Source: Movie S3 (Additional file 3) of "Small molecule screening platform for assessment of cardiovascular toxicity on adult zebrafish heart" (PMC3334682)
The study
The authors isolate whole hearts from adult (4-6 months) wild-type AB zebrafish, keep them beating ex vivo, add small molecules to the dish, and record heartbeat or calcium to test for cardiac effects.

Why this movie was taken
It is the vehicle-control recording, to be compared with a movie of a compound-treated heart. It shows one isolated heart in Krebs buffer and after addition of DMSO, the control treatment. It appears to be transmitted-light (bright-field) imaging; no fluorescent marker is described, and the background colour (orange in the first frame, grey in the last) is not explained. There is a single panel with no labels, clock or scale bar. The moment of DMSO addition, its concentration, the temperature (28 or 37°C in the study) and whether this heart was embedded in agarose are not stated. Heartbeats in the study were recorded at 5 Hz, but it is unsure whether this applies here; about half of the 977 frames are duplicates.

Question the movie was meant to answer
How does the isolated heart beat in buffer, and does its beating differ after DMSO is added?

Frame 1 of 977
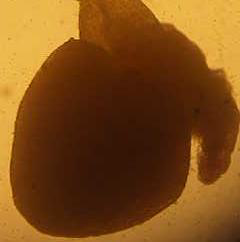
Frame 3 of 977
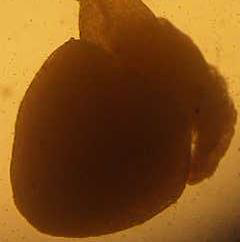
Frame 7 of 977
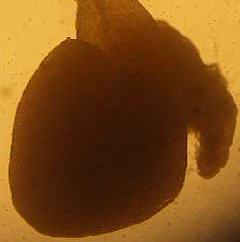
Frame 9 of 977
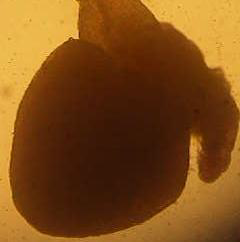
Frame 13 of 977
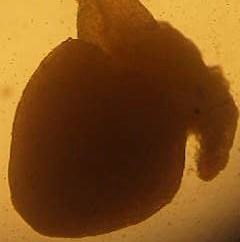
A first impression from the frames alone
The rhythm switches between two cycle lengths, and which one dominates reverses near frame 305. Beat intervals cluster at about 6-8 frames and about 10-12 frames. Before about frame 300 the short cycle dominates, interrupted by long cycles that can come two in a row (33-57, 77-101). After frame 305 the long cycle dominates, interrupted by groups of short ones (375-389, 503-519, 595-609, 681-703). The second half is roughly the mirror image of the first, which suggests switching between two states rather than smooth slowing. The atrium leads in both states and the extra time is spent at rest, so the cause probably lies upstream of the atrium. Candidates are competition between two pacemaker sites, a bistable pacemaker, or variable exit block. The ratio of about 1.7 fits simple two-to-one block poorly, but two-frame timing steps leave some room. An untreated or vehicle heart that changes rate by about 40 percent is also a poor baseline for a rate assay.

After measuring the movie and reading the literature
Two-speed heartbeat, probably in drug-treated not control heart
One isolated zebrafish heart in a "vehicle control" movie jumps between two fixed beat intervals, and its rhythm spectrum matches the curve the paper plots for the drug clofilium, so the two supplementary movies were probably exchanged.

A heart led by one steady pacemaker should show one beat interval with a small spread. This one does not. Timing every beat from four edges gives 99 intervals in two tight groups, 43 at 3.56 +/- 0.15 kept frames and 56 at 5.86 +/- 0.21, with none from 3.85 to 5.2. At 5 Hz per kept frame that is about 84 and 51 beats per minute. Short intervals are 31 of 39 before frame 305 and 12 of 60 after. The first reader's observation stands, apart from the strict mirror image.

I found no recording fault that explains it, though alternate frames were not decoded. Contractions look similar in both modes, the slow cycle adds rest, and no clear atrial contraction hides inside 56 slow cycles. The atrium leads, so the extra time lies at or before it. Fixed two-to-one block is unlikely at a ratio of 1.65. Two pacemaker sites, one bistable pacemaker and runs from an atrial focus all remain, and nothing here maps the site.

The premise that this is a vehicle heart is the weak point. The only other movie, labelled clofilium, is regular (CV 0.047 against 0.237), yet the text says clofilium had the dramatic effect and DMSO none. All 9 red post-clofilium peaks that I read from Fig 2B between 600 and 1,700 mHz lie within 15 mHz of a peak in S3 before its flash. With equal freedom to choose window and time base, 0 of 300 beat-shuffles and 0 of 300 run-shuffles matched as well, so the order of runs matches too. A free time base returns 5.00 Hz. The blue pre-treatment peak and its harmonic match S2, and no other heart panel does, by eye.

Several results count against an exact match. S3 has peaks at 756, 952 and 1480 mHz that I did not read in the figure, its slow peak is taller, and the part after the flash does not match (r=0.14). Surface spots did not show that both movies are of one heart. Caption and panel differ in dose. An exchange of files or captions is the simplest account, not a proven one; a wrongly built figure would look the same.

Irregular pacing in slack isolated zebrafish sinoatrial tissue is known (PMC8919049), as are jumps between two pacemaker sites in mammals (PMC7770336). What is left is one coarsely sampled heart with two discrete intervals, probably drug-treated. It should not be cited as evidence that vehicle hearts are poor baselines. Anyone reusing these movies should check the labels with the authors.

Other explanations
A. True vehicle heart, unstable (about 15%, includes B). For: caption; slack isolated zebrafish sinoatrial tissue beats irregularly (PMC8919049). Against: the Fig 2B match; the authors' "no effect of DMSO"; DMSO changed neither rate nor variability (n=6) in PMC8919049.

B. Movie labels right, figure built from the wrong recordings. Not excluded by pixels. Against: it makes the clofilium movie the steady one, contrary to the paper's text.

C. Control recorded after clofilium on the same heart (about 5%). For: similar outline. Against: match to the "post" curve; spots differ.

Mechanism rivals, none directly tested:
D. Atrial ectopic, re-entrant or triggered runs on a slow rhythm (about 35%). For: fixed short interval, abrupt runs. First long cycle after a run is hardly longer (5.93 against 5.84, SD 0.20), which discriminates poorly.
E. Exit block (about 10%). Fixed 2:1 is contradicted by the ratio 1.645; varying or Wenckebach-type block is not excluded.
F. Dropped frames or changing camera rate (under 5%). Against: similar contraction shapes, extra time at rest, one time base of 5.00 Hz, steady S2 in the same format. Not excluded outright, since alternate frames were not decoded.
G. Missed weak beats: checked, no clear mid-cycle contraction; very small ones would escape.

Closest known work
PMC3334682 (source, opened): same rhythm as a spectrum, labelled clofilium. It does not resolve intervals, the change at frame 305 or the label conflict.

PMC8919049 (nearest independent; opened, passages only, figures not seen): isolated zebrafish sinoatrial node; slack tissue irregular, preload steadies it; initiation site varies and was multifocal in 2 of 8; DMSO without effect. Same: irregular isolated zebrafish pacemaker. Left as new: two discrete intervals in one heart, probably under clofilium.

PMC7770336 (opened, passages): rat and human atrium, leading pacemaker jumps between two discrete sites as rate changes. Same: two-site idea. Differs: mammal, mapped, autonomic drugs.

PMC13420546 (search abstract only): abrupt doubling of rate by 2:1 sinoatrial block in a patient; ratio 2, not 1.65.

PMC5855091 (search abstract only): clofilium in isolated rabbit heart, ventricular arrhythmia; not atrial two-interval switching.

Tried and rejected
Detector misses posing as long intervals: three split. Interval alternation in short runs: correlates with frame phase (0.41, -0.46), so probably sampling bias. Overdrive suppression: no clear effect. Brightness or addition as trigger of the change: it precedes the flash by about 160 file frames. First shuffle tests let only the real data choose its window; repeated with equal freedom, where the result held. Same-heart test by surface spots: did not match (a check was a failed script). Post-flash S3 against the red curve: no match, r=0.14.

